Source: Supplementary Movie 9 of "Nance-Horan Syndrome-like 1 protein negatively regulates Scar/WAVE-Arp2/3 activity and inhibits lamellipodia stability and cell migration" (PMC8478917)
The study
The authors ask what NHSL1 (Nance-Horan Syndrome-like 1) does in cell migration and in lamellipodia, the actin-filled membrane extensions at the front of crawling cells. They use B16-F1 mouse melanoma cells plated on laminin, including lines in which NHSL1 was disrupted by CRISPR.

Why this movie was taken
It is part of the measurement of leading-edge behaviour. Left column: a control B16-F1 cell. Right column: a cell of the NHSL1 CRISPR 2 line, described as a full knockout. Bottom row: live fluorescence of LifeAct-EGFP (grey), which labels F-actin, with red arrows that appear to be the protrusion vectors calculated automatically along the segmented cell edge. Top row: the outline of the same cell, blue where the edge is protruding and red where it is retracting. Frames are 5 s apart; the printed clock (min:s) runs from 00:00 to 09:35. The scale bar is probably 20 µm, as in the matching figure.

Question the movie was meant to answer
How do protrusion and retraction along the cell edge, and over time, compare between control cells and cells without NHSL1?

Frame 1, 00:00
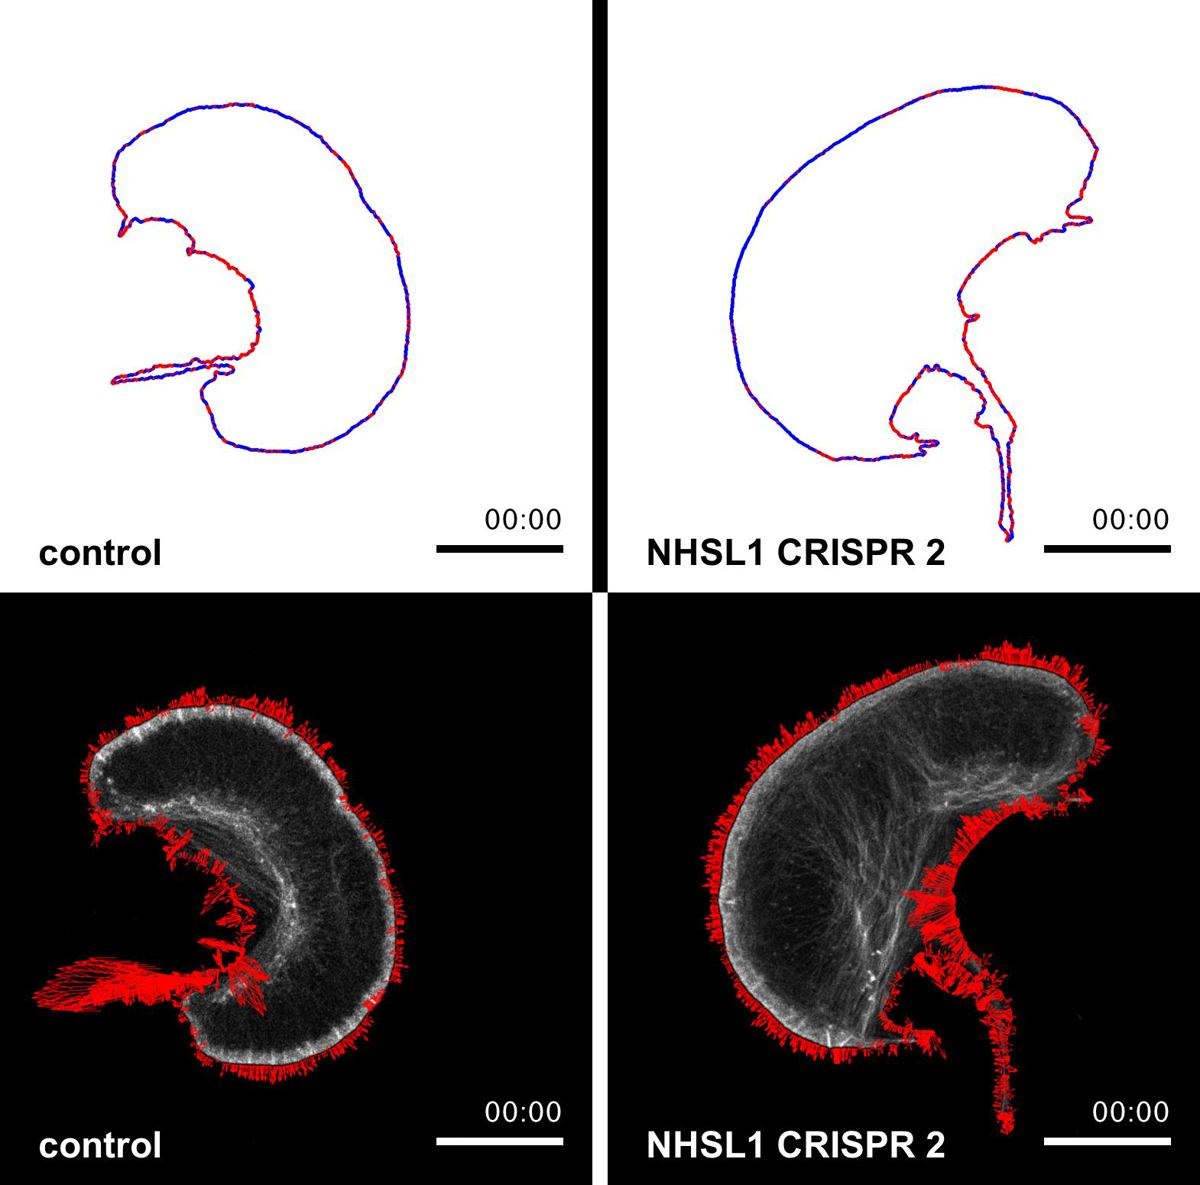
Both melanoma cells are already polarised for crawling, each with a broad convex front and a concave rear trailing a thin tail. In a lamellipodium, Rac and the WAVE complex activate Arp2/3, which builds branched actin whose growing ends push the membrane outward. Adhesions to laminin resist the actin's rearward flow, and myosin contraction normally pulls in the rear. NHSL1 is related to the Nance-Horan syndrome protein, which carries a WAVE-homology domain, so it may plausibly act on this machinery. Losing it could change how fast the edge advances, how long each advance lasts, or how often it reverses.

LifeAct shows a dense F-actin band behind each front, bright and patchy in the control, broader and more even in the knockout, with a few microspike-like bundles. Thicker bundles gather toward the rear, probably contractile; in the knockout they converge toward the base of one flank. Short outward vectors line both fronts while much of each rear retracts, so the cells are advancing away from their concave sides. The control front is interrupted by small retracting segments; much of the knockout front is protruding continuously. The large vectors on the control's tail may partly reflect poor edge matching. One interval in one cell each cannot yet show an NHSL1 effect.

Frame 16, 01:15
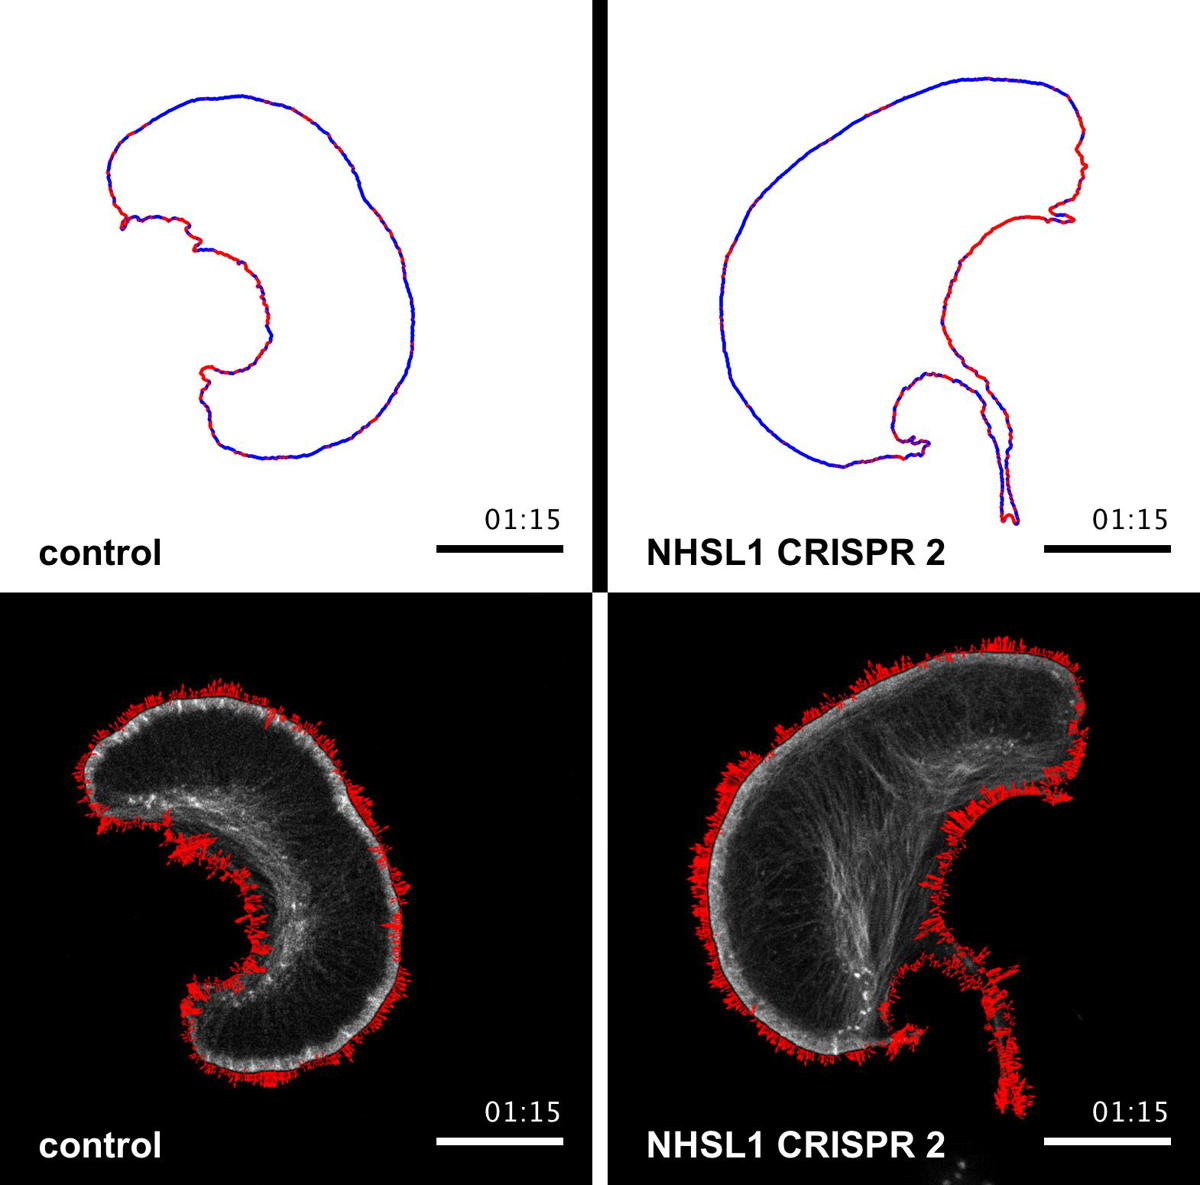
Both cells crawl on, actin assembly pushing their fronts while their rears follow. The control's front advances roughly 1 µm, unevenly: a shallow dent between two lobes deepens because that stretch lags its neighbours, and short retracting segments keep interrupting the edge. The knockout's front gains nearly 2 µm at its most advanced part, behind an almost unbroken protruding arc, while the flank at its far end retracts. A steadier balance of polymerisation, rearward flow and adhesion could explain that persistence, but this is still one cell of each kind.

The control's tail shortens, slowly until about 00:40 and then quickly, and is gone from the outline by 01:15. Its adhesions probably gave way under tension, though the thin tail could partly have faded below detection; the long vectors crossing the cell are probably edge mismatches. The knockout keeps its tail, its tip drawn in only slightly. F-actin bundles still converge on one flank there, now in a clearer fan, consistent with sustained contraction.

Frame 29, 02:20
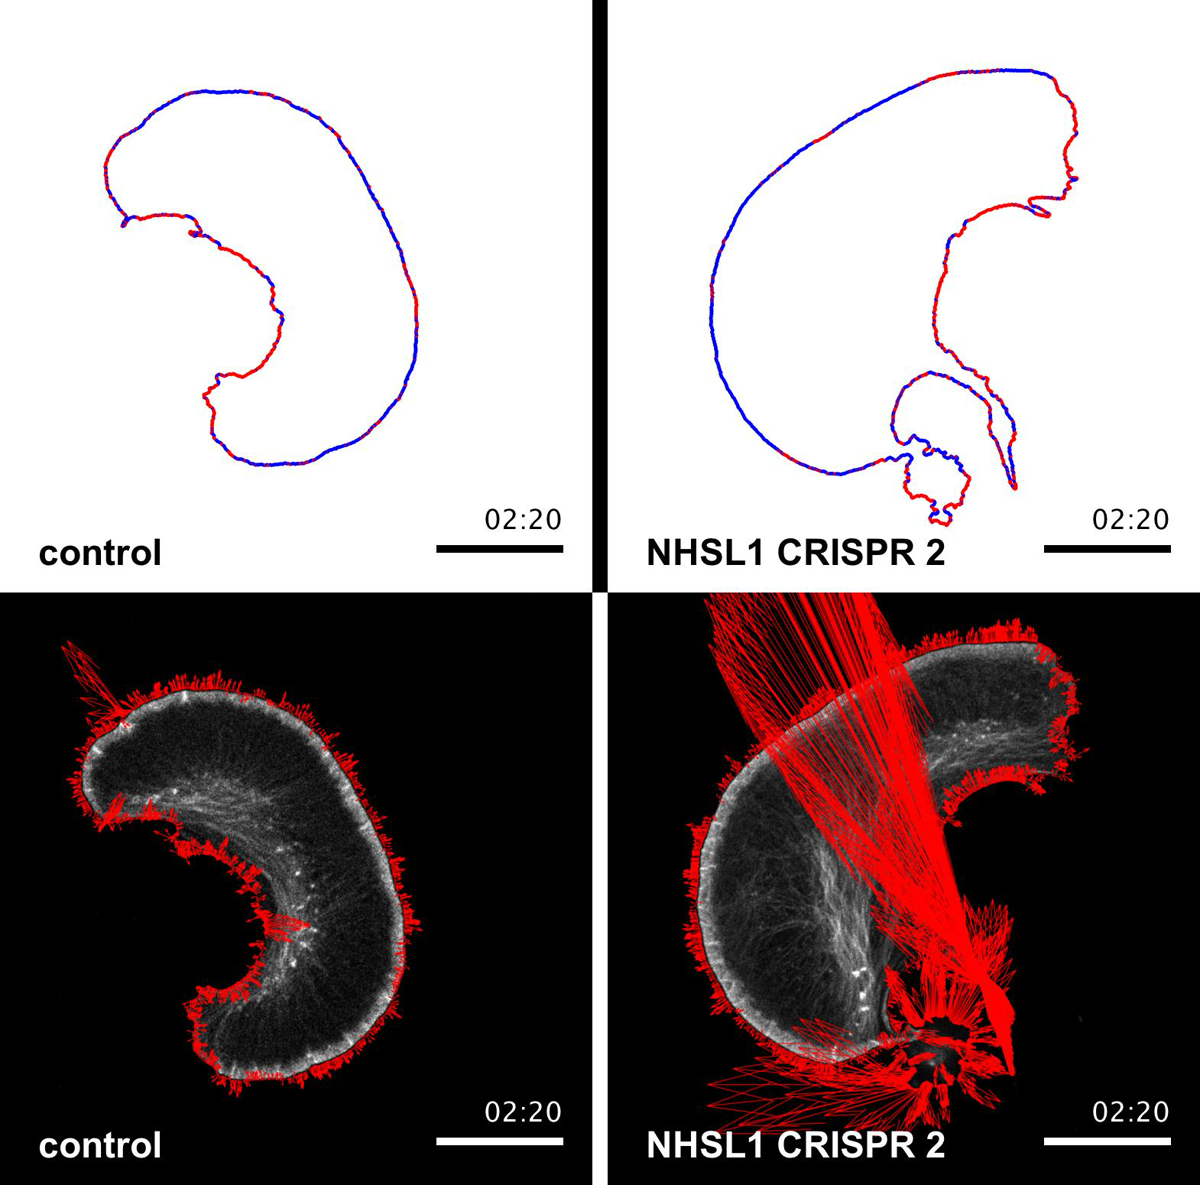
Both cells keep crawling, and the control shows that a lagging stretch of its front can recover. The dent between its two lobes shallows as that stretch advances up to about 1.3 µm, while the edge just ahead of it gains only about 0.2 to 0.4 µm. Local actin assembly or adhesion has probably strengthened there, or membrane tension has evened out the edge. Its concave rear follows by about 1.2 µm, and by nearly 2 µm in places.

The knockout's front again gains about 1.5 µm. Brief stalls on its upper arc come and go, as they have since the start, without stopping the net advance, and the flank at that end still retracts. Its tail tapers to a point, and the detected tip draws back by roughly 6 µm, mostly after 01:50, as would be expected if rear adhesions are yielding to contraction. A fainter LifeAct thread reaches beyond that tip, so part of the shortening is the tail thinning below detection.

The rounded outgrowth beside the knockout's lower flank is not a new protrusion: a separate, faintly labelled fragment drifts in and is merged into the outline by 02:20, so the giant vectors there are artefacts.

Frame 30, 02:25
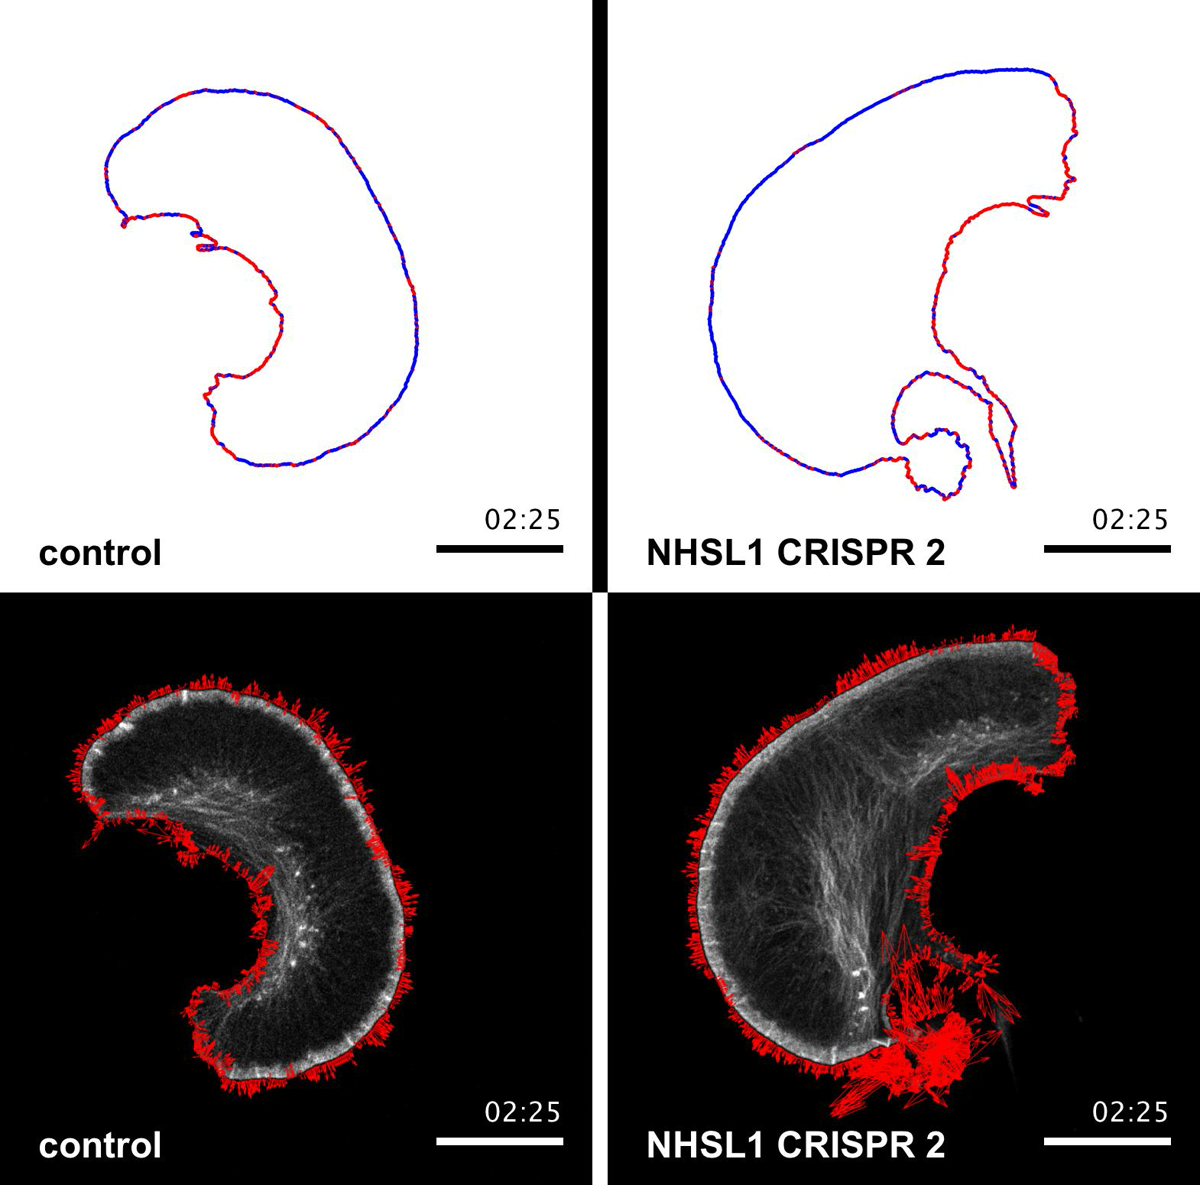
Both cells keep crawling, but in 5 s their fronts advance only about 0.2 µm or less, so the useful evidence is how quickly the edge switches sign. The retracting stretches on the knockout's upper arc have mostly returned to protrusion, leaving the front almost unbroken again apart from its lowest end. They were therefore brief pauses, perhaps little more than edge-detection noise. The control's front also changes sign locally: its end by the upper flank switches partly from retracting to protruding, while short retractions remain scattered along the rest.

The knockout's rear keeps retracting along its concavity, with little change in its tail. With the giant vectors gone, LifeAct shows that its F-actin bundles span the cell body, fanning from behind the front toward the lower flank, an arrangement that could carry contractile tension. The vanished vectors reflect edge matching around the merged fragment, not a sudden change in motility.

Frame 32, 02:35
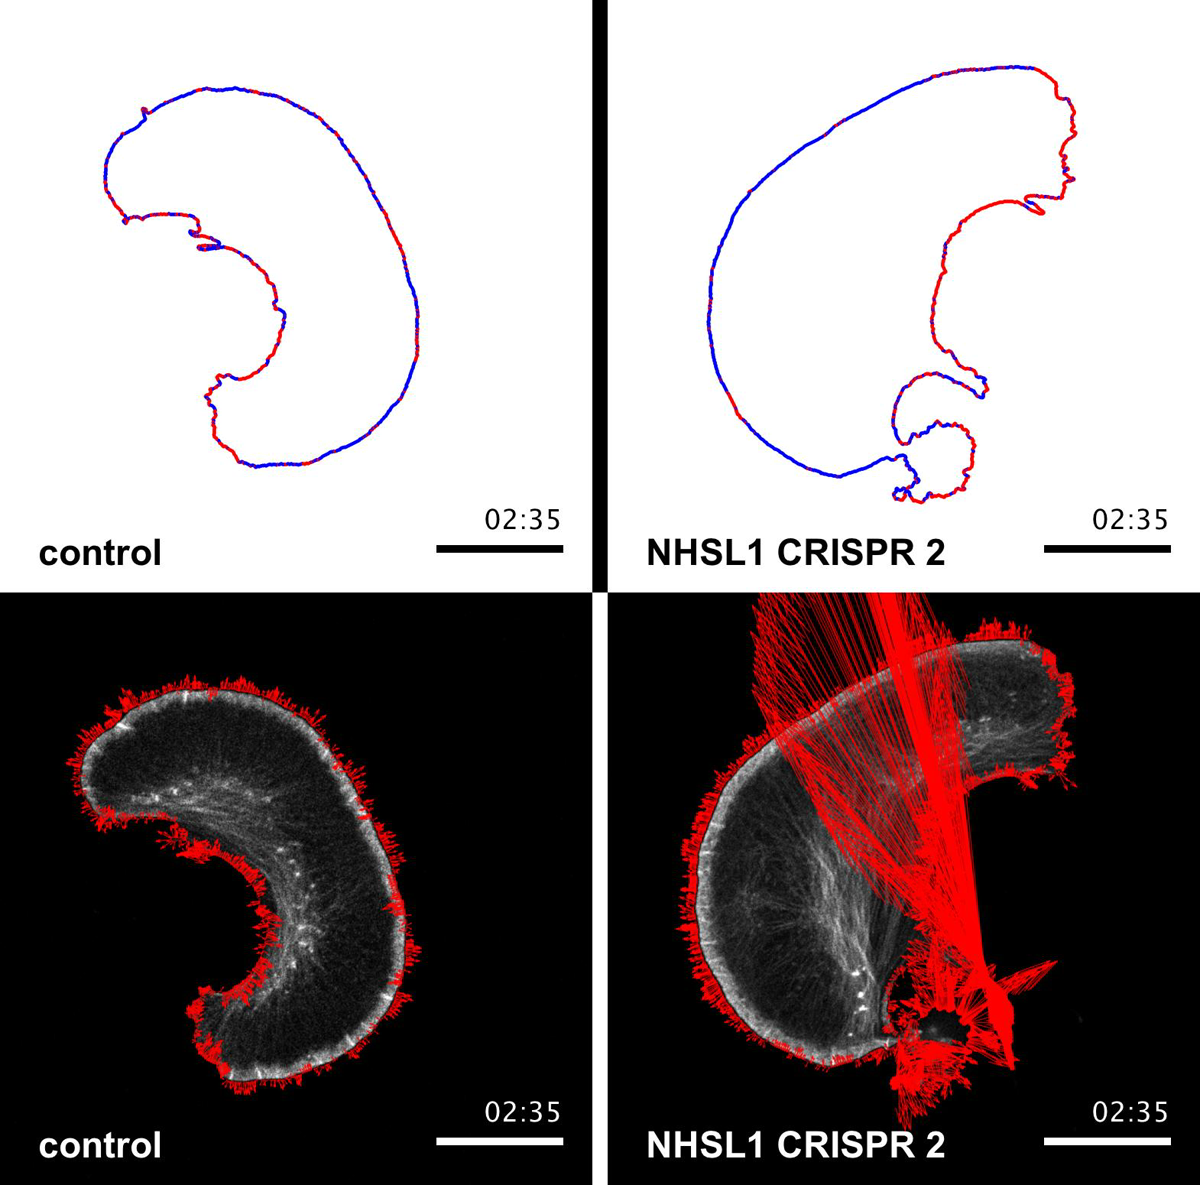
The knockout cell's tail has thinned to a narrow neck at its base. At 02:30 the two sides of the outline meet there while the tip stays put, and at 02:35 the outline keeps only a short stub, so the neck has fallen below LifeAct detection. The tip has not snapped inward, as it would if rear adhesions had suddenly let go, so the distal tail is probably still held on the laminin while its neck is drawn out under contractile pull. The giant vectors come from matching edges across that change in outline.

Neither crawling machinery changes noticeably. The knockout's front stays almost entirely protruding, advancing about 0.4 µm at most, with a brief retracting stretch on its lower arc. The control's front still flickers between signs. A tiny spike appears near its upper flank, beside an actin bundle that was already there, possibly a microspike pushing just past the lamellipodial edge.

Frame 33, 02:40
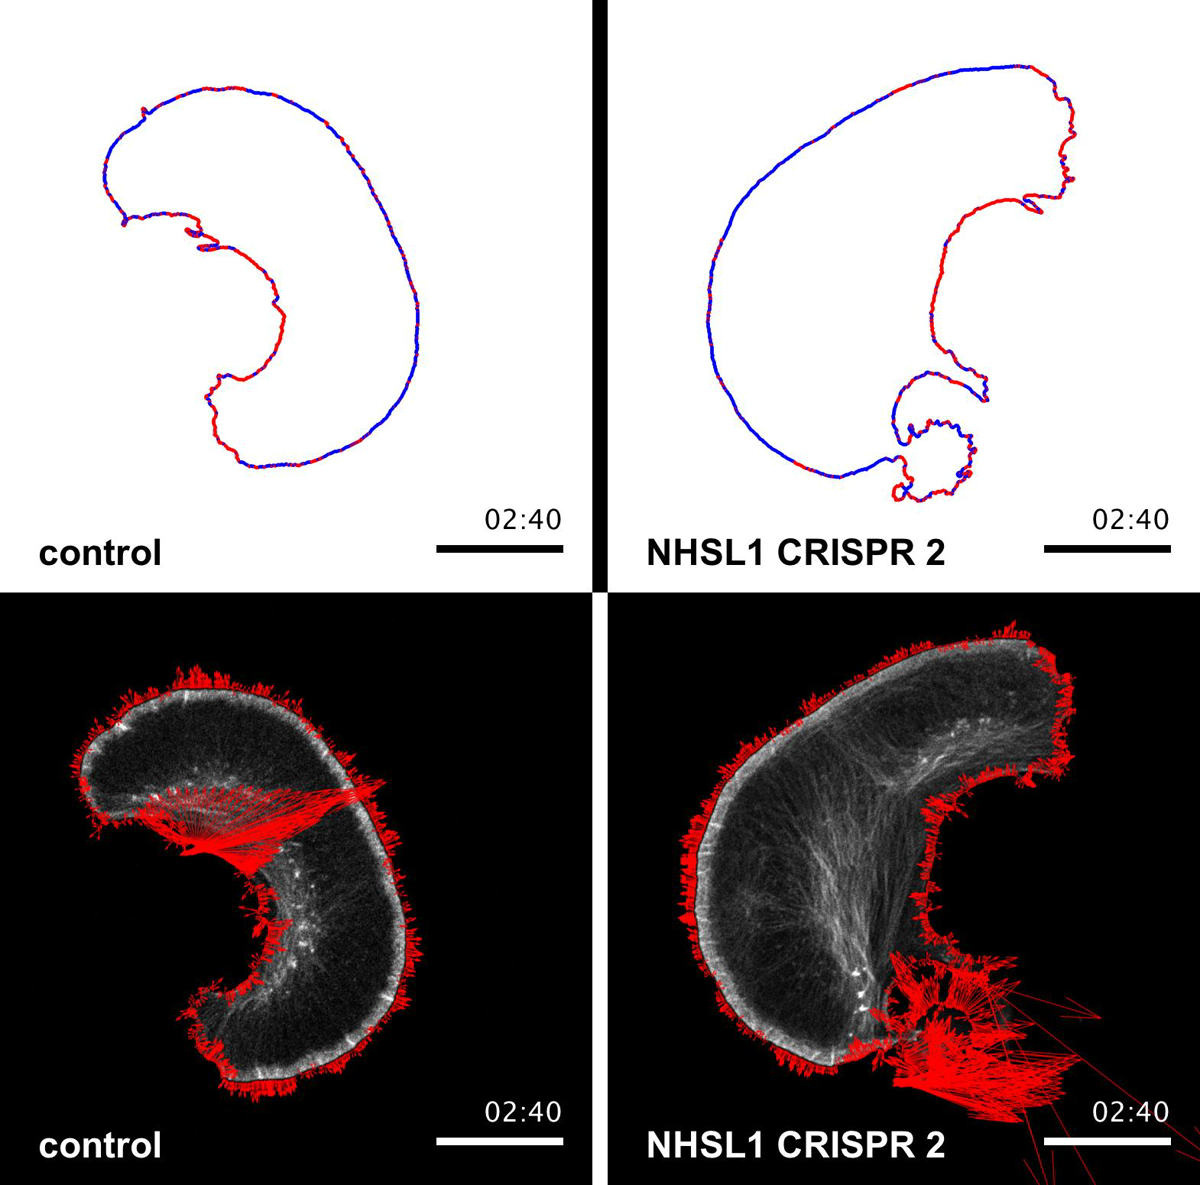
Both cells hold the same crawling state. Their fronts move about 0.2 µm or less in these 5 s, so the informative change is again in edge sign. The knockout's brief retraction on its lower arc has returned to protrusion while another short one appears nearer the lower flank, suggesting small local stalls, or detection noise, rather than a front losing its drive. In the control, retraction eases along the leading edge and lower front but spreads over the upper arc. About 30% of its front is still retracting against about 10% in the knockout, so its interruptions move along the edge rather than stop.

The knockout's outline still ends at a short tail stub, but faint LifeAct remains where the distal tail lay, so the tail is thinned at its neck rather than lost. LifeAct now shows a second set of bundles along the rear of the upper arm meeting the main fan, probably a continuous contractile network.

The giant vectors crossing the control begin at its folded rear edge and are probably mismatches.

